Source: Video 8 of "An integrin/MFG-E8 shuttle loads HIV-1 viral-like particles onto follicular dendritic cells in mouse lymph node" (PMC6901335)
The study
The authors inject fluorescent, non-replicating HIV-1 VLPs into mice and image lymph nodes to study how macrophages lining the subcapsular sinus (SCSMs), follicular dendritic cells (FDCs) and B cells handle them.

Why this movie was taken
It films transferred b12 B cells (b12HL, knock-in receptor specific for HIV-1 gp120) and wild-type B cells in the inguinal node of live mice by two-photon microscopy. Two clips follow one another. Clip 1: newly arriving B cells, filmed from 40 min after transfer; VLPs given 3 h earlier. Green, NL4.3-GFP VLPs; red, b12; wild type violet-blue in the on-screen label (caption says white); blue, FDC network (CD21/35 antibody) and capsule (second harmonic). HEV, follicle, sinus and capsule are labelled; yellow-white signal is not explained. Clip 2 ('Follicle Top'): B cells transferred a day before VLPs, filmed from 1 h after VLPs; b12 red, wild type blue, tails show the past 20 time points; green VLPs mark SCSMs. Clock h:min:s; scale bars 50 µm.

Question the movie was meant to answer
Where do b12 and wild-type B cells go, how do they move relative to VLP-bearing cells, and do they differ?

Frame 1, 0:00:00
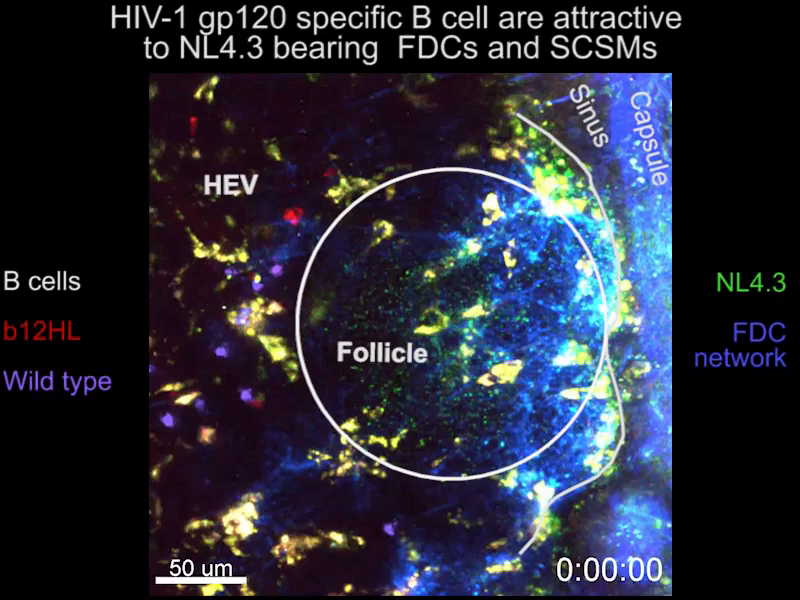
This lymph node is set up to bring rare B cells together with antigen arriving in lymph. In lymph nodes generally, subcapsular sinus macrophages (SCSMs) catch particles at the sinus floor, and some of that material reaches follicular dendritic cells (FDCs), which hold it intact for B cells. Blood-borne B cells enter through high endothelial venules (HEVs) and crawl toward CXCL13-rich follicles whatever their specificity. Comparing b12 with wild-type cells therefore asks what gp120 recognition adds to this shared homing: a different route, slower movement, or longer contact with VLP-bearing cells.

About three hours after injection, antigen is already in place. NL4.3-GFP is densest along the sinus floor, where SCSMs sit, and fine VLP puncta extend into the follicle, many over or beside the FDC network, consistent with FDC capture. The newcomers have barely begun: nearly all the b12 and wild-type cells I can identify lie on the HEV side, with one wild-type cell beneath the follicle and none clearly inside it, so the two populations start from similar territory. Large, irregular cells bright in several channels are probably autofluorescent or particle-laden macrophages; their signal cannot be read as VLP alone, and it could hide B cells near the sinus. A single frame says nothing yet about motility or attraction.

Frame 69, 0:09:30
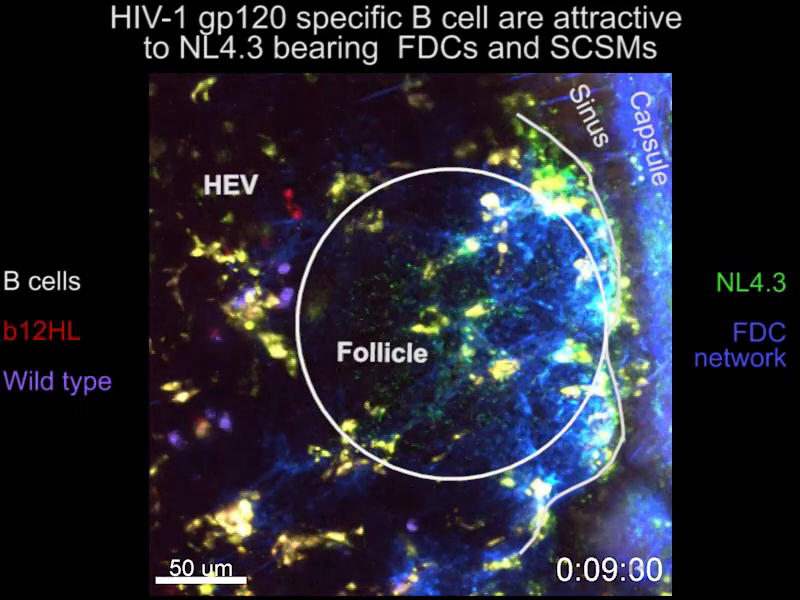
The newcomers are still in their entry territory, searching locally rather than advancing on antigen. B cells generally linger around HEVs before CCR7 and CXCR5 guidance carries them to the follicle, so this fits ordinary early homing. A b12 signal stays within about 10-15 µm of its starting place near the HEV and ends as two adjoining bodies, either two cells or one stretched cell. Wild-type cells rearrange around it and a few sit just outside the follicle edge. No b12 or wild-type cell clearly enters the follicle. With so few cells, and some leaving the imaged volume, neither preference nor a speed difference can be claimed.

VLP-rich SCSMs and the FDC network largely hold position, keeping antigen available. Inside the follicle, one multichannel-bright cell stretches into a thin, beaded form and another becomes more compact, so they are remodelling, probably as phagocytes probing their surroundings.

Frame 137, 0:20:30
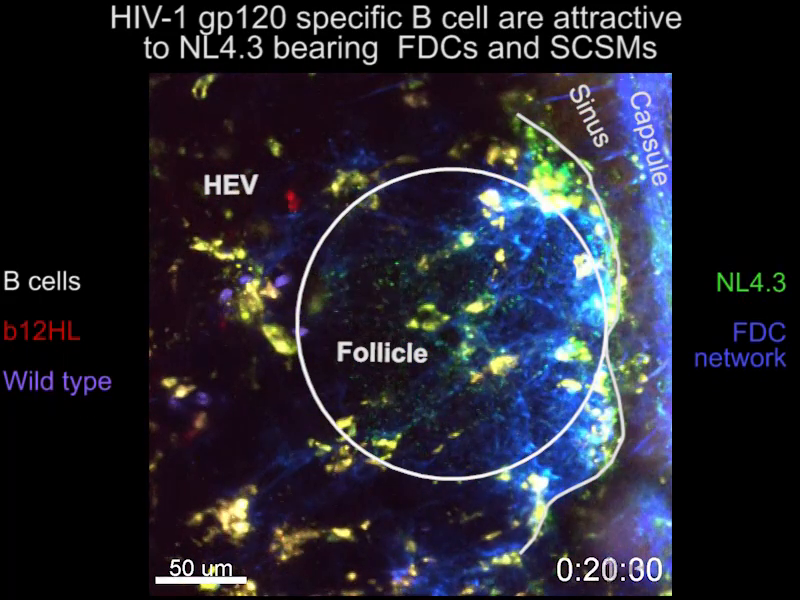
The wild-type B cells keep crawling, and one has probably now reached the follicle border, while the tracked b12 cell is still held up by the HEV. Between about 13.5 and 20 min, a wild-type cell works its way from the cluster outside the follicle to its edge, roughly 23 µm at 3-4 µm/min, and it is still there at the end. That pace suits ordinary amoeboid homing, probably CXCR5-guided, and needs no gp120 recognition; B cells that had just left HEVs in another study crawled at about 5 µm/min (PMC9715433). Other wild-type cells stretch, round up or leave the imaged volume.

The b12 signal alternates between compact and two-lobed but shifts only about 10 µm or less, so it is active without travelling. It does not visibly touch a VLP-bright cell, so antigen arrest is not shown; slow exit from the HEV region is an alternative.

SCSM-associated VLPs and follicular puncta stay in place. One multichannel-bright follicular cell, already wrapped in a ring around a dark centre, begins to break into separate lobes, probably a phagocyte reshaping around a neighbour or vacuole.

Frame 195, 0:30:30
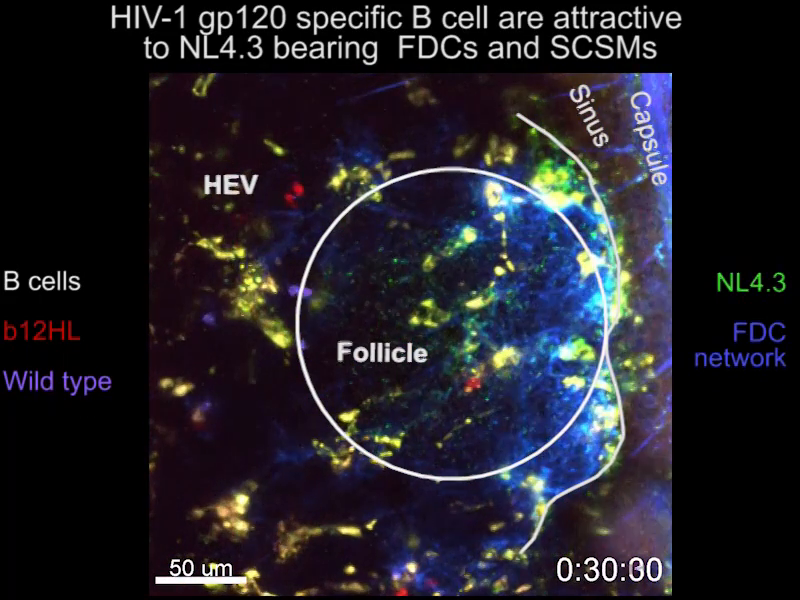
A b12 B cell is now deep in the follicle, among VLP puncta at the FDC network's inner margin and beside a multichannel-bright cell. It is the first B cell I can place clearly inside. It appears only at the end, so it probably entered from another depth: the b12 signal by the HEV is still there, and covering that roughly 140 µm in about two minutes would be far too fast for a B cell. The location puts it where gp120 could be sampled, but one appearance shows neither contact nor arrest. Since about 22 min a further b12 cell has also been visible outside the follicle, well away from the labelled HEV, where it hardly moves.

Wild-type cells are also homing. Around 28 min an elongated group appears beside the HEV-side b12 signal. At the same time a separate wild-type cell emerges from the bright cluster next to the follicle, and by 30 min that cell is crossing the edge. The earlier border cell dips just inside, is lost from view for about two minutes, and a wild-type cell then reappears some 10 µm along the edge; it may or may not be the same one. Follicle entry thus remains explicable by shared chemokine guidance. The HEV-side b12 signal splits into two bodies and rejoins without leaving, while VLP-rich SCSMs and FDCs stay put.

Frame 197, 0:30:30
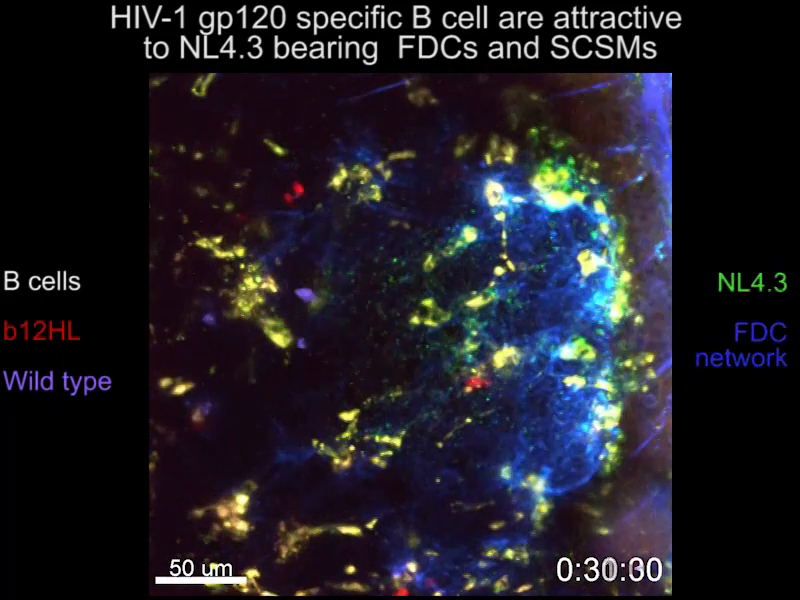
The B cells are crawling in short steps: only seconds have probably passed, at most about one sampling step. The follicular b12 cell stays beside the same multichannel-bright cell and extends from a compact body into a flatter, tapered one, as a crawling or probing lymphocyte would. Its persistence makes a stray flash of signal less likely, but seconds of co-location still cannot separate gp120-driven contact from passage through the FDC region.

The wild-type cell at the follicle edge is moving too. Its long outline a moment earlier is two successive positions superimposed, and it is now a single tapered body just inside the border, so it has stepped forward by several micrometres rather than changed shape on the spot. Active crawling is therefore not peculiar to b12 cells. The HEV-side b12 signal is essentially unchanged.

With the outlines gone, the VLP-rich SCSM layer is clearer as a near-continuous band along the outer face of the FDC network. Antigen is thus held both at the sinus border and, as puncta, deeper in the follicle, while most of the identifiable B cells remain on the HEV side.

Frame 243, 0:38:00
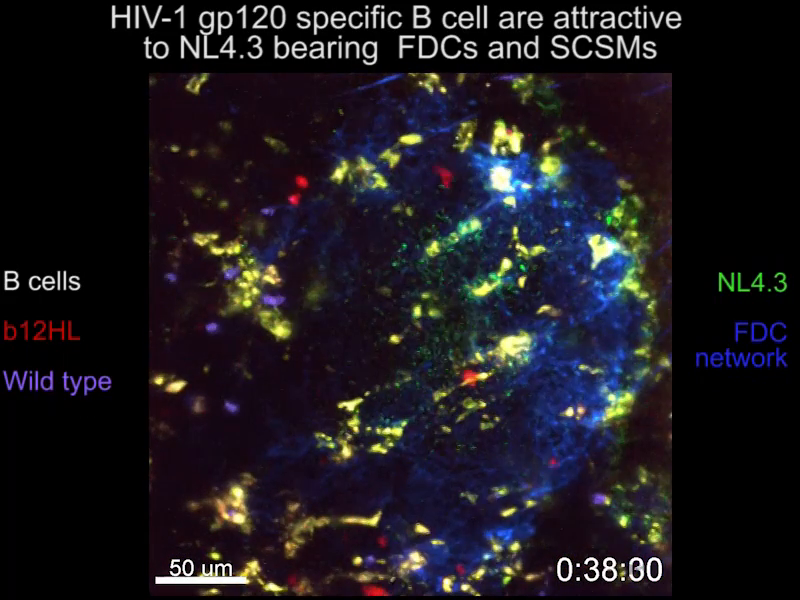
The follicular b12 cell is patrolling, not arrested. It leaves the multichannel-bright cell, stretches toward the FDC network, turns, rounds up and loops back to within about 5 µm of its start. That path of roughly 55 µm in 7.5 min is ordinary follicular B-cell speed. Staying local among VLP puncta would let it sample gp120 repeatedly, but local wandering on FDC-associated CXCL13 explains it too.

The wild-type cell that had just crossed the follicle edge turns back. It curves along the inside of the border and crawls out again to the bright cluster on the HEV side, over 30 µm of path at about 5 µm/min, so reaching the follicle does not commit a cell without gp120 specificity to staying. Whether it felt too little CXCL13 or simply turned by chance cannot be told.

A second b12 cell appears near the FDC network's upper inner margin and barely moves for about six minutes before stretching, although it sits some 30 µm from the nearest VLP-bright cell. The HEV-side b12 pair, now two distinct bodies, still lingers, and more b12 cells appear beyond the far side of the follicle. Wild-type cells multiply on the HEV side, and one lies beside VLP-bearing cells by the sinus, so proximity to antigen is not exclusive to b12 cells. The capsule fades as the SCSM band thins, so the imaged depth probably drifted; VLP loss or new arrivals cannot be inferred from counts.

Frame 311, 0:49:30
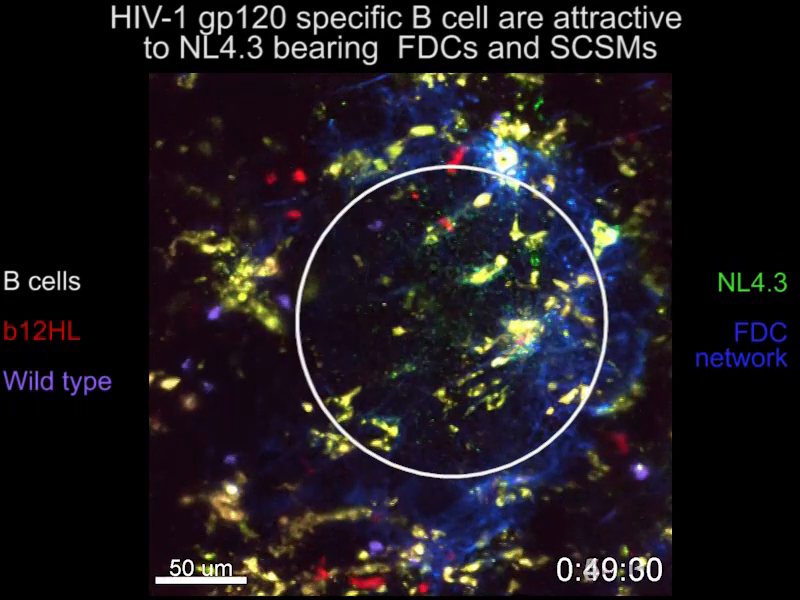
The follicular b12 cell slows at a multichannel-bright cell and then slips from view, so it may be arresting there, but continuous contact is not shown. It crawls roughly 18 µm in two minutes to that cell, slows as it overlaps it and shrinks to a dim b12 patch by about 46 min. The b12 signal is absent for about a minute around 48 min, and a faint one returns at the same place from about 49 min. VLP puncta and FDC signal surround this spot, so gp120 binding through the b12 receptor could be supplying a stop signal. Masking by the bright cell, movement to another depth, a second b12 cell, or uptake of the cell or its debris could look similar.

The b12 cell at the upper FDC margin flexes and rounds but drifts only about 10 µm, so slow movement also occurs without visible contact with a VLP-bright cell. From about 46 min, another b12 cell appears beside a VLP-bearing follicular cell, and others lie outside the follicle, beyond its far side and near the sinus.

A wild-type cell also appears inside the follicle, so entry does not require gp120 recognition. The HEV-side b12 pair separates and a third body appears nearby, consistent with continued homing. The SCSM band has thinned with the depth drift, so counts remain unreliable.

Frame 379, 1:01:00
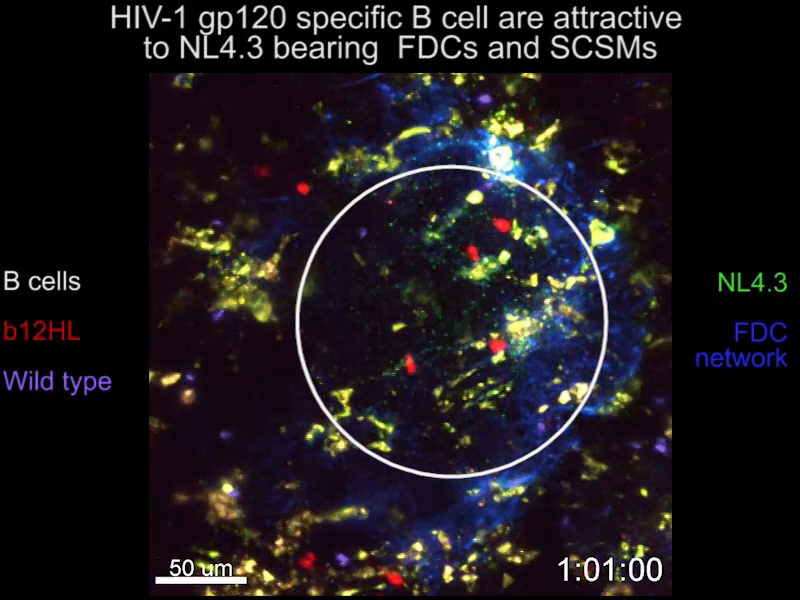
Several b12 B cells are settling in the VLP-containing part of the follicle, which strengthens the case for antigen-linked slowing. An intact b12 cell emerges at the central multichannel-bright cell, crawls locally until about 55 min, then barely moves for the rest of the interval; it is probably the cell that slipped from view there, and uptake or debris now looks less likely, though a second cell is possible. Another b12 cell first sits against a VLP-bearing follicular cell, leaves it after about 50 min, travels roughly 15-20 µm and ends against a different one, so contact with antigen-bearing cells can be broken and renewed. A third emerges from another depth beside a further multichannel-bright cell and holds its position for over seven minutes. The upper-margin b12 cell is not this one: both are visible at once before the former fades at the network's outer side. gp120 binding could trigger actin remodelling and adhesion that stall migration here.

A newly visible b12 cell farther from the bright VLP-bearing cells crawls at about 5-7 µm/min, showing that b12 cells remain motile. But the follicular wild-type cell, also away from those cells, stays within about 10 µm, so slow movement is not unique to b12, and several b12 cells also linger outside the follicle. More b12 than wild-type cells are now visible inside, though entries from other depths prevent a firm preference claim.

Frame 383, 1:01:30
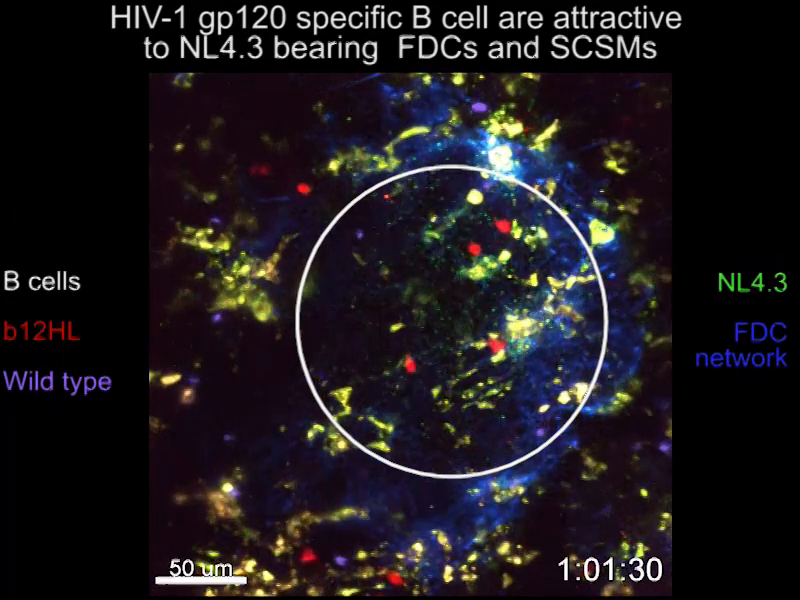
The follicular b12 B cells hold their places over this half minute but keep remodelling, so they are slow rather than inert. The b12 cell that ended against a VLP-bearing follicular cell draws in the end facing it and rounds up, shifting only about 2-3 µm. It is either loosening a contact or simply between protrusions. The b12 cell at the central multichannel-bright cell becomes more tapered without leaving it.

The b12 cell farther from the bright VLP-bearing cells, earlier crawling at 5-7 µm/min, also shortens and barely advances. Brief pauses are part of normal stop-and-go B-cell migration, so holding still for 30 s cannot be credited to gp120. Only the minutes-long stays described earlier bear on antigen arrest.

A wild-type cell outside the upper FDC network steps about 5 µm in the same half minute, showing ordinary crawling; its brief double outline is two successive positions superimposed. The wild-type cell inside the follicle shifts only slightly.

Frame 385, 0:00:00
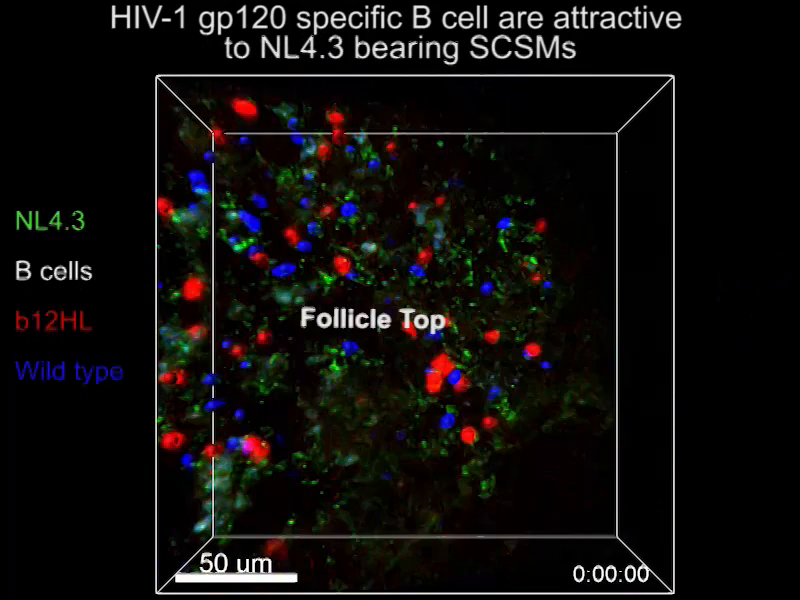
At the follicle top, resident B cells of both specificities share the territory where SCSMs display newly captured virus-like particles. This is a new preparation, not a continuation: these B cells had a day to home before VLPs arrived, so the slow HEV entry that complicated the first clip should matter much less. Imaging starts about an hour after VLPs, and NL4.3-GFP already forms a patchy, branching mesh, as expected if SCSM bodies and processes carry particles over the follicle.

Many b12 and wild-type cells intermingle within this mesh, and both types lie beside VLP-rich patches. Shared follicular homing can explain that proximity without gp120 recognition. Several b12 cells crowd together around a wild-type cell, and a few b12 cells appear to overlap VLP signal, but depth projection can make separate cells seem to touch. No movement is visible yet; the test is whether b12 cells slow or stay near SCSMs more than wild-type neighbours in the same tissue.

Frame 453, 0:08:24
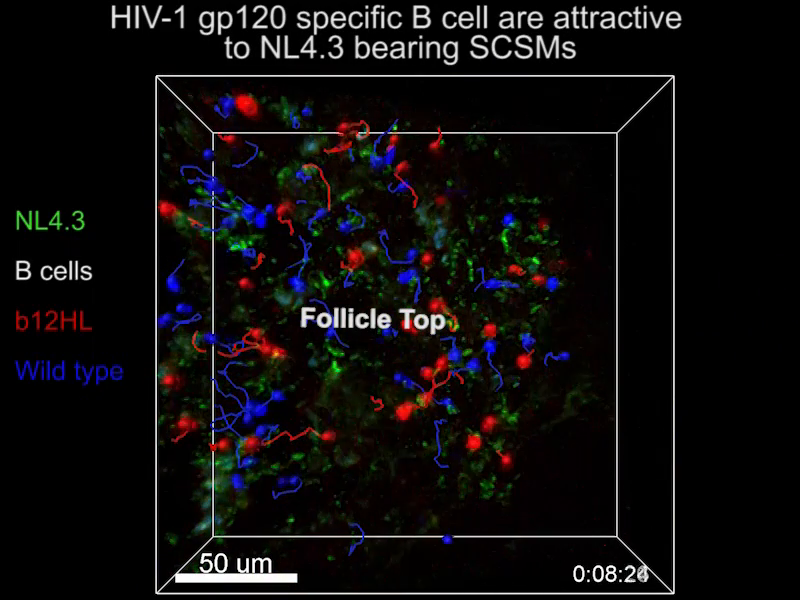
Both B-cell populations are patrolling the follicle top, and the clearest difference so far is that the longest journeys belong to wild-type cells. Many wild-type cells leave looping paths 20-40 µm long, some crossing one another, typical of CXCL13-supported amoeboid searching, and a few end 13-28 µm from their start. Several b12 cells shift only about 1-7 µm in eight minutes, including one that makes a short, coiled path among VLP puncta. Receptor binding to gp120 on SCSM processes could be triggering adhesion that shortens their steps.

The b12 response is not uniform arrest. One b12 cell crawls roughly 25-30 µm, and the crowded b12 group loosens and extends about 15-20 µm. Within it, and in a second b12 group that forms and moves a short way, small spots of VLP signal overlap b12 cells, fitting contact or antigen acquisition, though depth overlap remains possible.

Staying local is not special to b12 cells, however. About half of the wild-type cells that can be followed throughout also shift less than 6 µm, some of them beside VLPs, and the typical net shift is close to 4.5 µm in both populations. Not every cell carries a track, so the difference is only suggestive. The SCSM mesh stays put: B cells come to the antigen.

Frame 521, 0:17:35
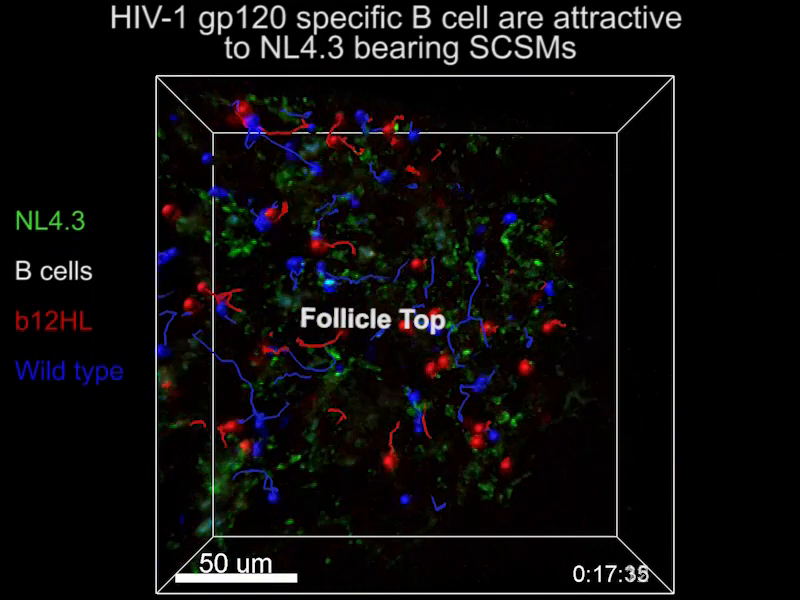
The difference hinted at earlier holds: several b12 B cells stay within small territories while some wild-type cells keep covering ground, as expected if gp120 engagement shortens b12 steps. Along the follicle's sparser side, at least three b12 cells shift only about 2-5 µm in nine minutes near VLP puncta, and two others remain side by side. Some wild-type paths, by contrast, reach about 40 µm.

The separation is incomplete. One b12 cell leaves the second crowded group and crawls about 20 µm, while another moves some 15 µm past VLPs and then slows. The first b12 group has largely dispersed, so its clustering was transient.

One wild-type cell crosses roughly 35-40 µm, then pauses over a VLP-rich patch for about three minutes with overlapping signal, and another also overlaps VLPs. Such overlap is therefore no proof of b12-specific capture; non-cognate contact, complement-receptor binding or depth projection could produce it. Nothing here shows b12 cells steering toward SCSMs from a distance; retention after chance encounter explains the pattern better.

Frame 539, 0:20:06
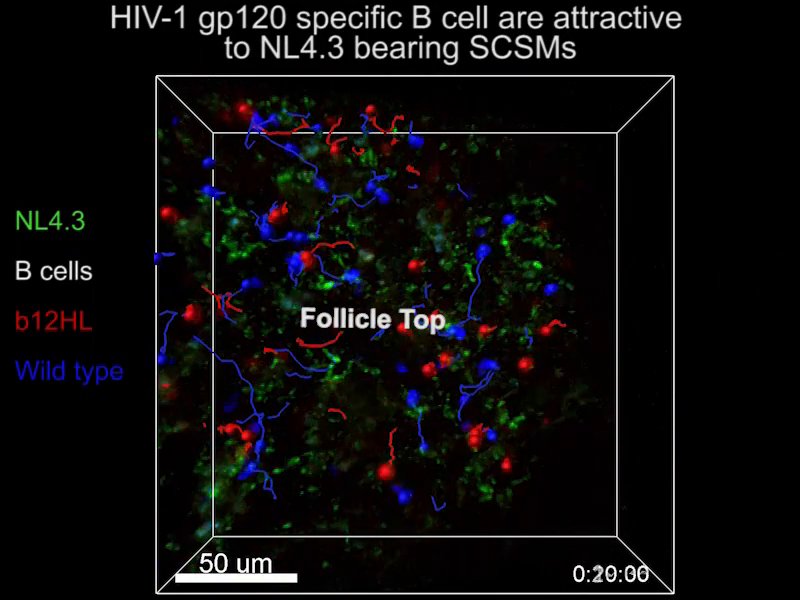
The overlap between B cells and VLPs is proving reversible, and contact alone does not anchor either type of cell. The wild-type cell that paused over a VLP-rich patch crawls about 10 µm away, leaving most of the bright VLP signal behind, so its overlap was probably passing contact or depth projection rather than bulk uptake. I cannot exclude that it took a few particles. A b12 cell likewise moves about 10 µm from a VLP spot that stays in place, so gp120 recognition need not produce lasting arrest.

Even so, several b12 cells on the follicle's sparser side again shift only about 1-3 µm in two and a half minutes, extending their long stays near VLP puncta. Receptor-triggered adhesion could sustain this. Nearby wild-type cells are also slow, however, while another wild-type cell crawls about 14 µm, so local tissue may contribute. One b12 cell stretches, advances about 8 µm and ends beside a wild-type cell, consistent with ordinary searching rather than steering toward SCSMs.

